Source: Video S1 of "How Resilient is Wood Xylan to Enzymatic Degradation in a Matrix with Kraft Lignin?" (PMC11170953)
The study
The authors build thin-film models of the plant cell wall, with birchwood xylan, pine kraft lignin or their mixtures spin-coated on a cellulose base layer. They examine them, and their treatment with a xylan-cutting enzyme (endoxylanase), by high-speed atomic force microscopy (HS-AFM) and surface plasmon resonance.

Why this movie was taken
It compares repeated scanning of two films in liquid (sodium phosphate buffer); as far as the text indicates, no enzyme is present. There are no cells or fluorescent markers. Left: xylan/lignin blend (ratio not stated on the label). Right: xylan without lignin; black is outside the scanned image, whose position in the panel shifts. Colour is surface height, dark low to pale high, 0 to 60 nm. An oscillating tip scans the surface in tapping mode. Each panel has its own clock, running from 0 s to 405 s (left) and 396 s (right), about 12 s per frame. Scale bars 100 nm.

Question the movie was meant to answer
How does each film's surface look and behave under repeated scanning by the tip, with and without lignin?

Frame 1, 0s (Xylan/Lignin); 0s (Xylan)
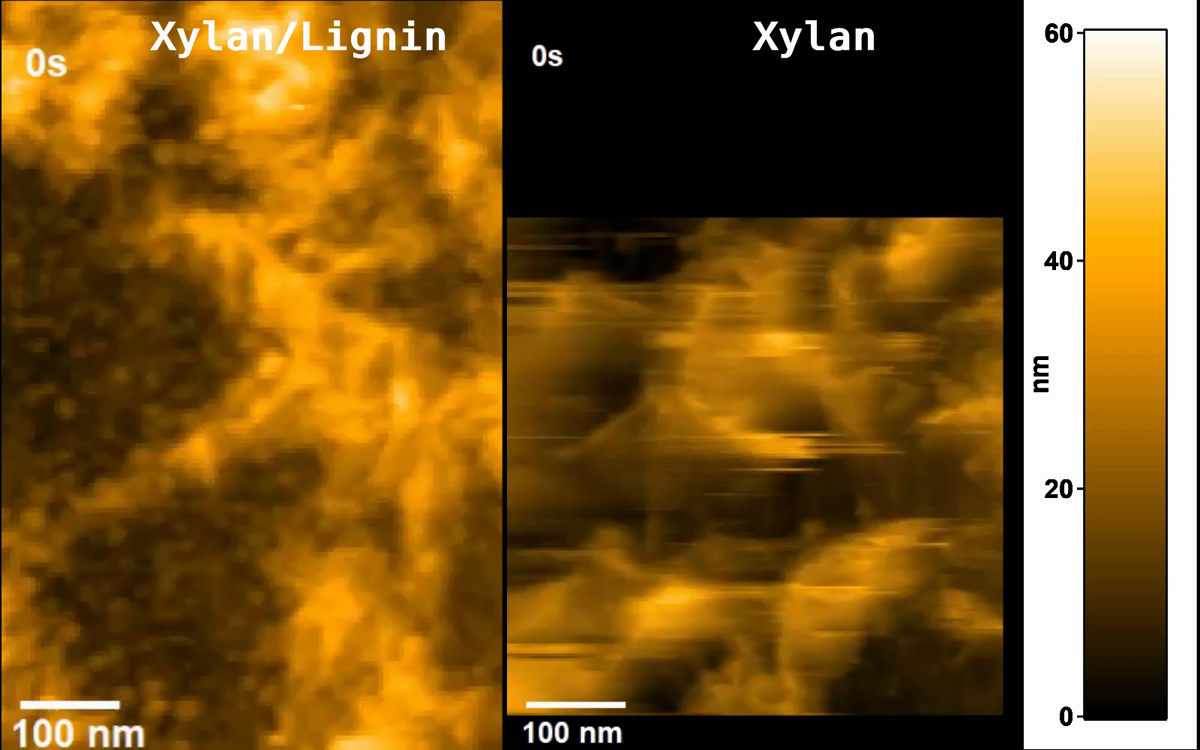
These films imitate the polymer matrix of a wood cell wall. In the wall, xylan, a hydrophilic chain of β-1,4-linked xylose, coats and bridges cellulose fibrils, while hydrophobic, aromatic lignin fills the spaces, stiffens the wall and limits access by water and enzymes. Here birchwood xylan lies on cellulose with or without pine kraft lignin, a pulping-modified form, so the blend probably relies mainly on physical contacts rather than the native lignin-carbohydrate bonds. With no enzyme indicated, repeated tapping tests how firmly each wet film holds together, a baseline for later digestion.

At the start, the blend is a textured, well-resolved solid: branching ridges roughly 30-40 nm high enclose basins near 10 nm, packed with grains about 10-20 nm across. Height alone cannot say which grains or ridges are lignin, xylan or exposed cellulose. The xylan film instead forms broad, smooth-edged mounds and hollows without that fine grain, as expected of swollen, aggregated polysaccharide. Streaks along the scan lines cross its mounds, suggesting that soft or loosely held chains give way under the tip or stick to it, although poor tip tracking on steep slopes could also cause them. Whether lignin makes the blend more stable needs later scans.

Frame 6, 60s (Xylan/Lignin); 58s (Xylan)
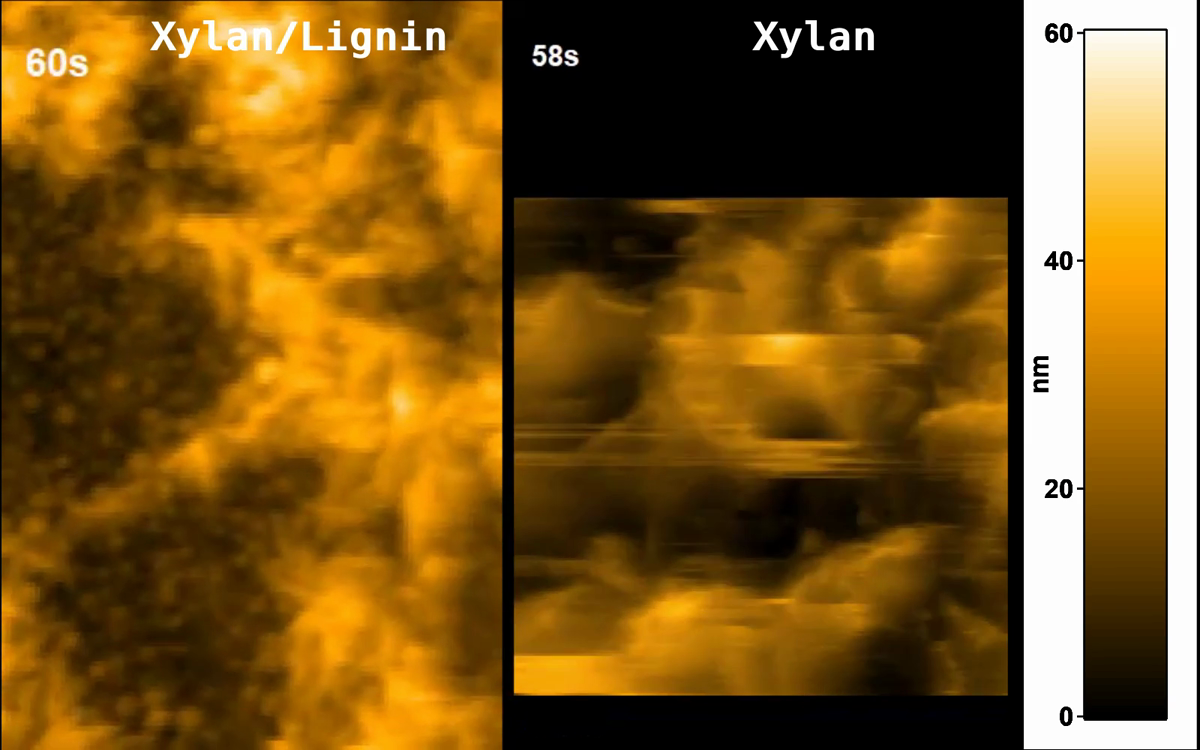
The blend holds together: after about a minute of tapping, its ridges, basins and even many individual grains keep their places and heights, so contacts within this wet film resist the tip's forces. Lignin probably contributes by clustering into water-poor domains that touch the xylan and limit its swelling. In intact maize walls lignin forms such hydrophobic nanodomains and meets xylan mainly through polar contacts (PMC6341099). The images do not show those contacts directly.

The xylan film keeps its main mounds, so it is not washing away, but its surface is less settled. The lower edge of the central mound is redrawn from scan to scan, and at 47 s a streaked band briefly crosses the slope to its left, consistent with soft, hydrated chains being pushed aside or sticking to the tip and then relaxing. Two changes last longer. A gap between the lower mounds becomes shallower within the first 12 s. The hollow below the central mound deepens: the whole image drops at 35 s, which is probably levelling, but by 58 s the floor also lies about 4-5 nm further below the mound top than at the start. Tapping may be shifting loosely held xylan, though line-by-line levelling or a changed tip could still contribute, so net loss of polymer is not established.

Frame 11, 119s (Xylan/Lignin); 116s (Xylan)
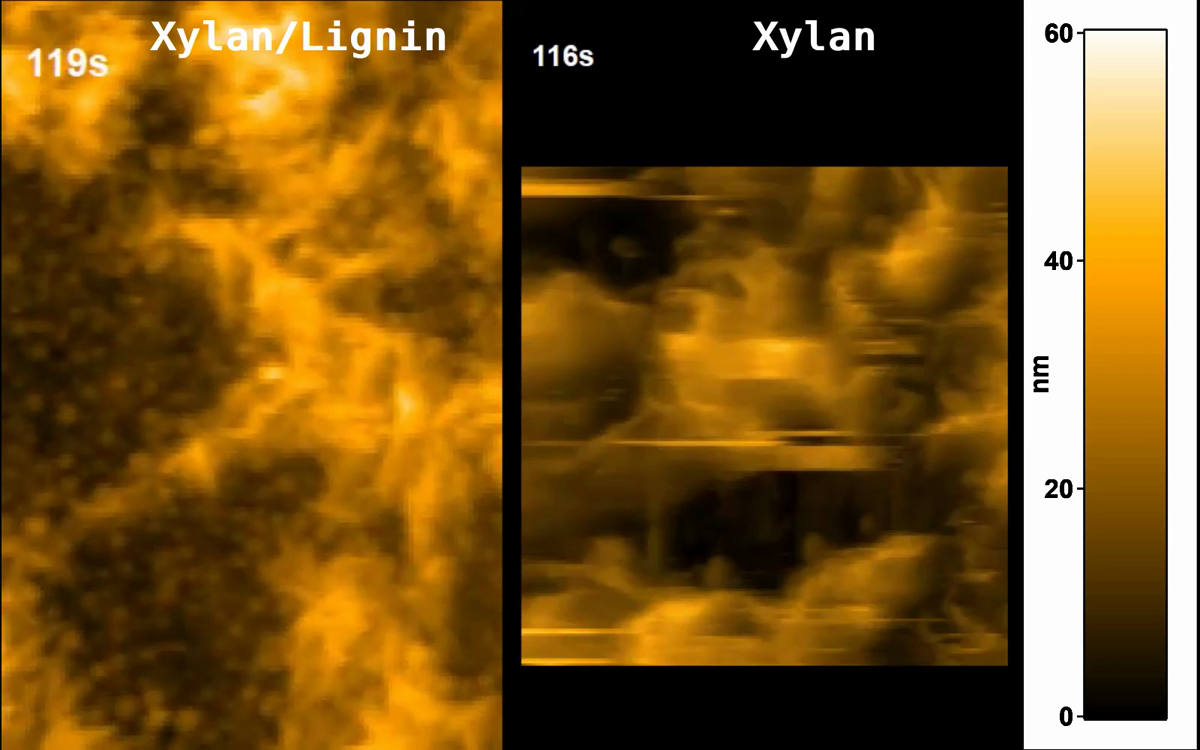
Tapping keeps reworking the soft parts of the xylan film while its main framework holds. The dark floor of the hollow below the central mound widens by nearly a fifth by 70 s and then holds, while the floor sinks a few nanometres further below the mound top by 116 s, until much of it sits near the bottom of the height scale. Because this persists over several scans, the tip is probably compressing or displacing weakly entangled, hydrated chains that do not recover between passes. The mound's right flank, a continuous raised band at 58 s, is broken into streaks from 70 s, but its height there is much the same as before 58 s, so lasting loss at that site is unsupported. The upper-left hollow serves as a comparison: its floor shows no steady deepening, and a small lump on it, already visible by 35 s, stays in place. Deepening is therefore local, but levelling along the scan lines may still add to it and removal of polymer remains unproven.

The blend again keeps its ridges and basins. A smear over its lower-right ridge and the neighbouring gap at 71-83 s clears by 95 s, so it left no lasting damage. Grains on the same scan lines stay sharp throughout, so the disturbance was local, from loose polymer there or from the tip failing to follow the surface into the gap.

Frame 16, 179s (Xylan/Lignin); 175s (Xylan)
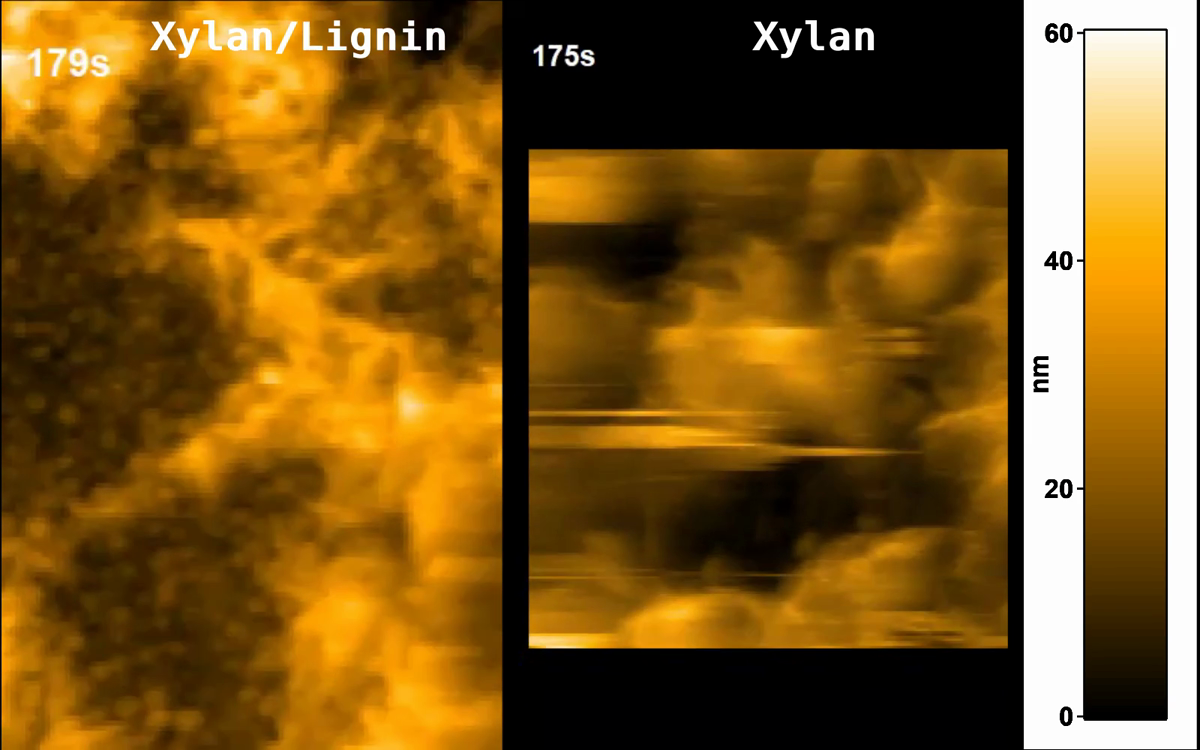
The xylan film is now mainly being disturbed repeatedly at the same soft sites, rather than steadily worn away. The hollow below the central mound stops widening, and its darkest area becomes somewhat smaller, which weakens the case for continuing polymer removal. From 128 s, a raised band, about 30-40 nm high where the floor had been below 10 nm, covers the upper part of the upper-left hollow. The small lump lies on the floor beyond the band's edge, yet it too fades from view, so the tip is also following that floor less well. From 140 s a streaked band replaces the thin ridge left of the central mound's base, where a similar band flashed up at 47 s. Both are present at 175 s. Loose, hydrated chains may be pushed up or catch the tip there. However, both bands begin at the edge of the scanned area and have straight sides along the scan lines, as expected if the tip fails to come down onto the surface; such loss of contact is common where fast-scanned surfaces drop steeply (PMC11821051).

The blend keeps its ridge network and grainy basins, but its lower-right ridge blurs over the neighbouring gap at 167-179 s, raising the gap from about 15 to 22 nm. Grains on the same scan lines stay sharp, so a generally blunted tip is unlikely. This area smeared and recovered earlier, so it may hold a weakly attached patch, or the gap may be too steep to follow.

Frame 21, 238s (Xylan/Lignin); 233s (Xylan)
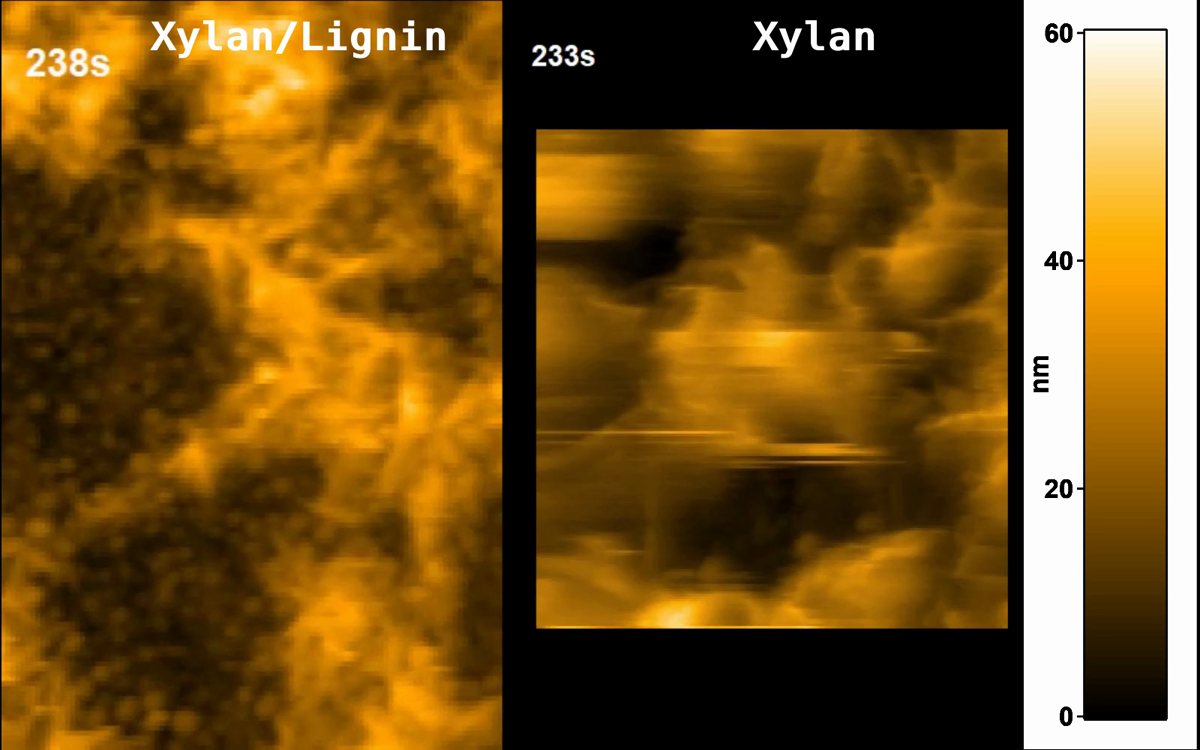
The blend recovers a second time, so its contacts still hold after nearly four minutes of tapping. The blur over the lower-right ridge is gone by 191 s, within one scan. The neighbouring gap reopens, and the ridge keeps its place and fibrous texture through 238 s. Such a quick, complete return favours a local, reversible cause: a loosely held patch deflected by the tip, or a gap the tip failed to enter. Torn or permanently flattened polymer would not return like this.

The xylan film is still disturbed at the same sites, but part of that disturbance is reversible. The band at the central mound's left foot thins by 198 s, thickens at 210 s, then shrinks to fine lines by 233 s, exposing a continuous slope. Just to its right, the streaked rim under the mound does roughly the opposite: it is missing from 186 to 221 s, leaving the mound sloping directly into the hollow, and returns at 233 s. Material building up would not come and go like this; probably hydrated chains intermittently catch the tip, or the tip loses the surface at that step. The hollow below persists without widening, and the band over the upper-left hollow remains, so neither progressive erosion nor full recovery is evident.

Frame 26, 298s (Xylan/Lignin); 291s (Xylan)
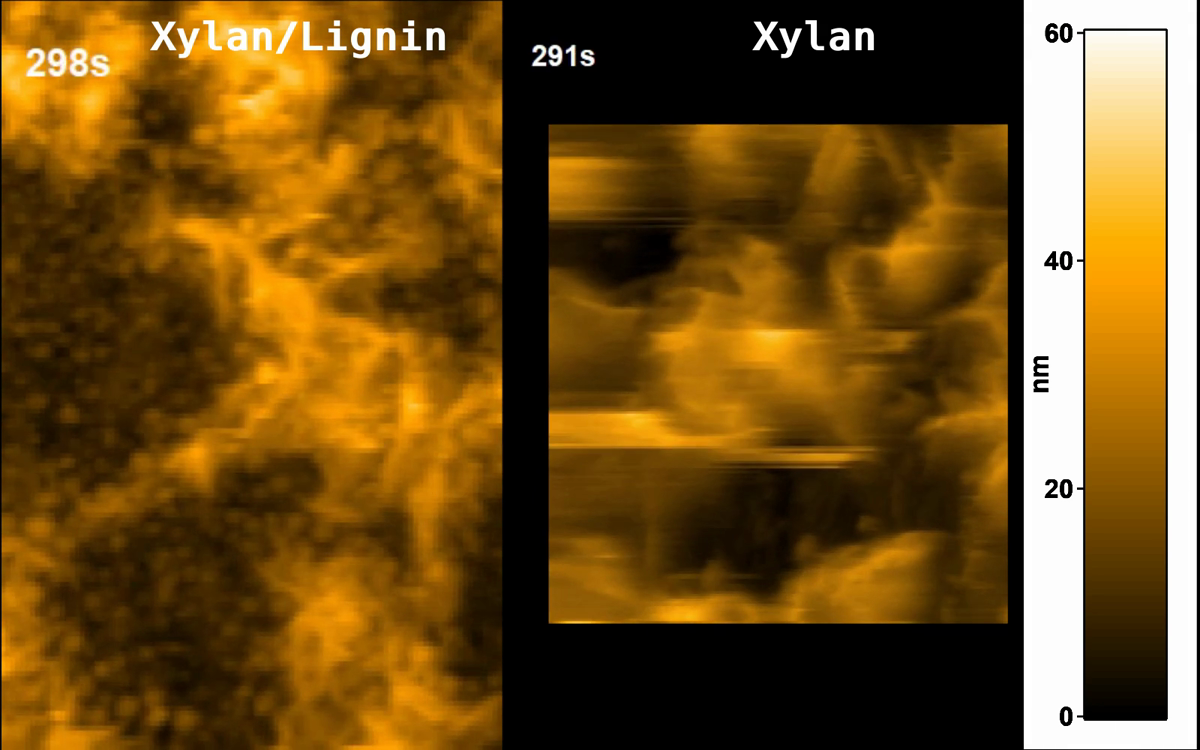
The xylan film keeps responding at the same weak sites, mostly reversibly. At the left foot of the central mound, the slope exposed at 233 s is crossed by a streaked raised band at 256 s, which thins to a few lines by 279 s and returns as a solid band about 35 nm high at 291 s. The streaks beneath the mound also thicken and thin, not always in step with it. Polymer is unlikely to pile up and vanish this fast, so loose, hydrated chains probably catch the tip intermittently, though tracking loss at the step could look the same.

The band over the upper-left hollow fades, its lower part dropping from about 32 nm at 233 s to 21 nm at 291 s, and the small lump on the floor beyond it is faintly visible again. This favours a fading disturbance there over lasting build-up. The hollow below the mound does not clearly widen, so erosion still lacks support.

The blend keeps its ridges and basins, and its grains are as sharp at 298 s as at any earlier time. Its central ridge still stands about 26-27 nm above the neighbouring basin, as at the start, so five minutes of tapping have neither flattened it nor worn away the grains.

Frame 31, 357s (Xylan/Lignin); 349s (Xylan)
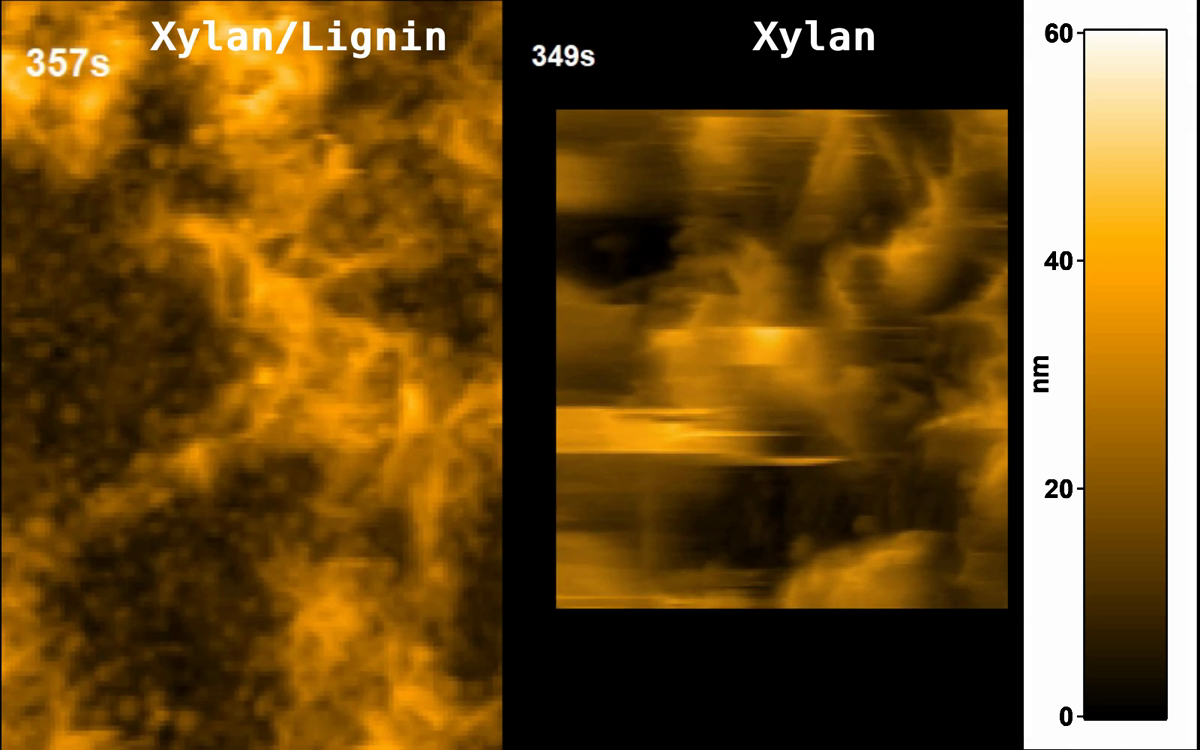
The xylan film partly recovers at one weak site while another stays disturbed. In the upper-left hollow, the lower part of the raised band drops from about 21 nm at 291 s to roughly 8-15 nm from 326 s, while its upper part remains near 20 nm. By 349 s the small lump, seen from the first minute, is clear again on the floor below the band. The lump was never under the band, so its return shows that floor polymer survived and that the tip is again following it; it does not show what the band itself was.

At the left foot of the central mound, the raised band now persists from 291 to 349 s, its streaks changing and its width greatest, about 45 nm, at the end. Beside it, a recess in the mound's lower edge shows again from about 314 s. A recess was already there in the first two minutes and was shallower from about 140 to 245 s, so this is not fresh yielding of xylan. The large hollow does not clearly widen.

The blend keeps its ridges, basins and sharp grains after nearly six minutes. Its steadier response fits lignin-supported cohesion, although different tip conditions could contribute to the contrast.

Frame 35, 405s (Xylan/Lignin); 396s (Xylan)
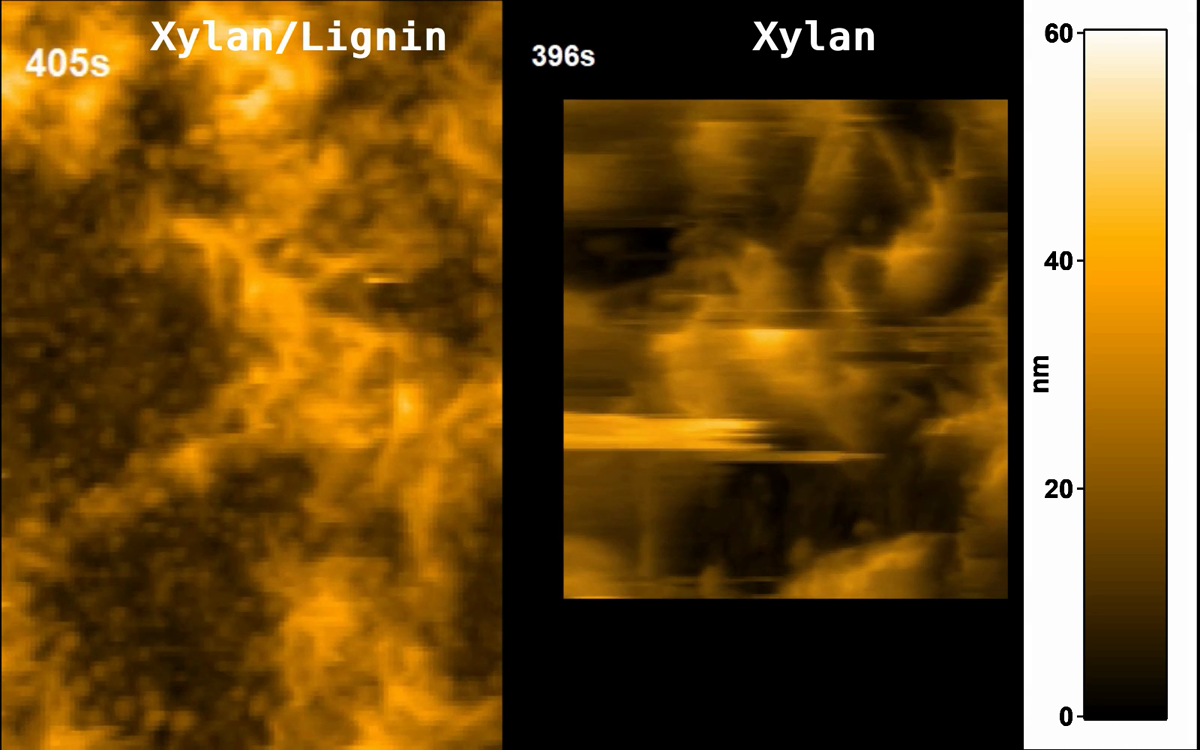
The xylan film ends as it has behaved throughout: the central mound and hollows survive, while the surface is still disturbed at particular sites. Most of the lower-left mounds have drifted out of the scanned area, so their fate is unknown. The band at the central mound's left foot persists but is narrower by 396 s, about 35 nm against 45 nm at 349 s, and the recess at its end remains. Streaks return to the right of the mound from 373 s, and by 396 s fine lines also cross its upper part. Both places were streaked before, including during the first two minutes, so old sites are flaring up again and the unsettled area is not clearly spreading. Mobile, hydrated chains or poor tip tracking could produce this. The upper-left hollow keeps its lump, and the large hollow does not clearly widen, so net erosion remains unsupported.

The blend keeps its ridge network and grainy basins to 405 s. Brief streaks at its lower-left edge (381-393 s) and in a gap beside the main ridge (405 s) leave the surrounding relief intact. Lignin probably helps bind this film, though one area per film and possibly different tips cannot prove it.

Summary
In the plant cell wall, hydrophilic xylan associates with cellulose, while hydrophobic lignin fills the spaces and helps exclude water. These enzyme-free model films show how such polymers hold together when wet and repeatedly tapped. The xylan/lignin blend kept its roughly 30-40 nm ridges and its grainy basins from 0 to 405 s, with grains as sharp at the end as at the start. Smears at its lower-right ridge (71-83 s and 167-179 s) cleared by the next scan and left grains on the same scan lines sharp, so they were local and reversible.

The xylan film kept its central mound, but parts of its surface stayed unsettled. The hollow below that mound widened by about 70 s and deepened relative to the mound until about 116 s, then stopped. A raised band covered the upper part of the upper-left hollow from 128 s and faded, with its upper part still near 20 nm at the end. Another band at the central mound's left foot came and went, then persisted from 291 to 396 s. Both bands began at the edge of the scanned area. Loose, hydrated chains catching the tip would explain this, but so would a tip failing to follow steep drops, a known fault of fast tapping-mode imaging (PMC11821051).

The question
The movie answers partly. Under repeated scanning, the blend is a finely textured network whose ridges and grains keep their places (compare 0, 119, 238 and 405 s). The lignin-free xylan forms smoother mounds that persist where they stay in view but scan less stably: its hollow deepens between 0 and 116 s, and streaked bands change between 233, 291 and 396 s. Neither film shows clear progressive erosion here. Lignin probably stiffens or binds the blend, consistent with its steadier surface. That cause is not shown, because there is one area per film, the tips and tapping forces may differ, and height images cannot separate soft polymer from poor tracking.

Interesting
1. The blend divides into ridges and basins packed with 10-20 nm grains. In other movies of this study, films with similar fibrous relief lose it after xylanase is added, leaving rounded grains. The grains are therefore probably lignin-rich and the fibrous ridges xylan-rich, in line with the separate lignin domains found in intact walls (PMC6341099). This remains an inference for the present area. Nanoscale infrared AFM could map each polymer directly.

2. Disturbance in xylan recurs at a few sites, while a small lump on the upper-left hollow's floor fades and returns in place. The lump shows that polymer there survived. Recurrence is well supported; its cause is uncertain. Comparing trace with retrace, rotating the scan direction, changing tapping force and mapping adhesion would separate mobile chains from tracking errors.

3. The xylan hollow changes early, then stops. Weakly held xylan may yield until firmer polymer or the cellulose base bears the load. Confidence is low, because levelling or tip changes could mimic this. Scanning alone can matter: in another movie of this study, a film that is apparently xylan on cellulose loses much of its raised material before xylanase is added. Rescanning a larger area with a fresh tip, and testing whether the hollow recovers after a pause, would help.

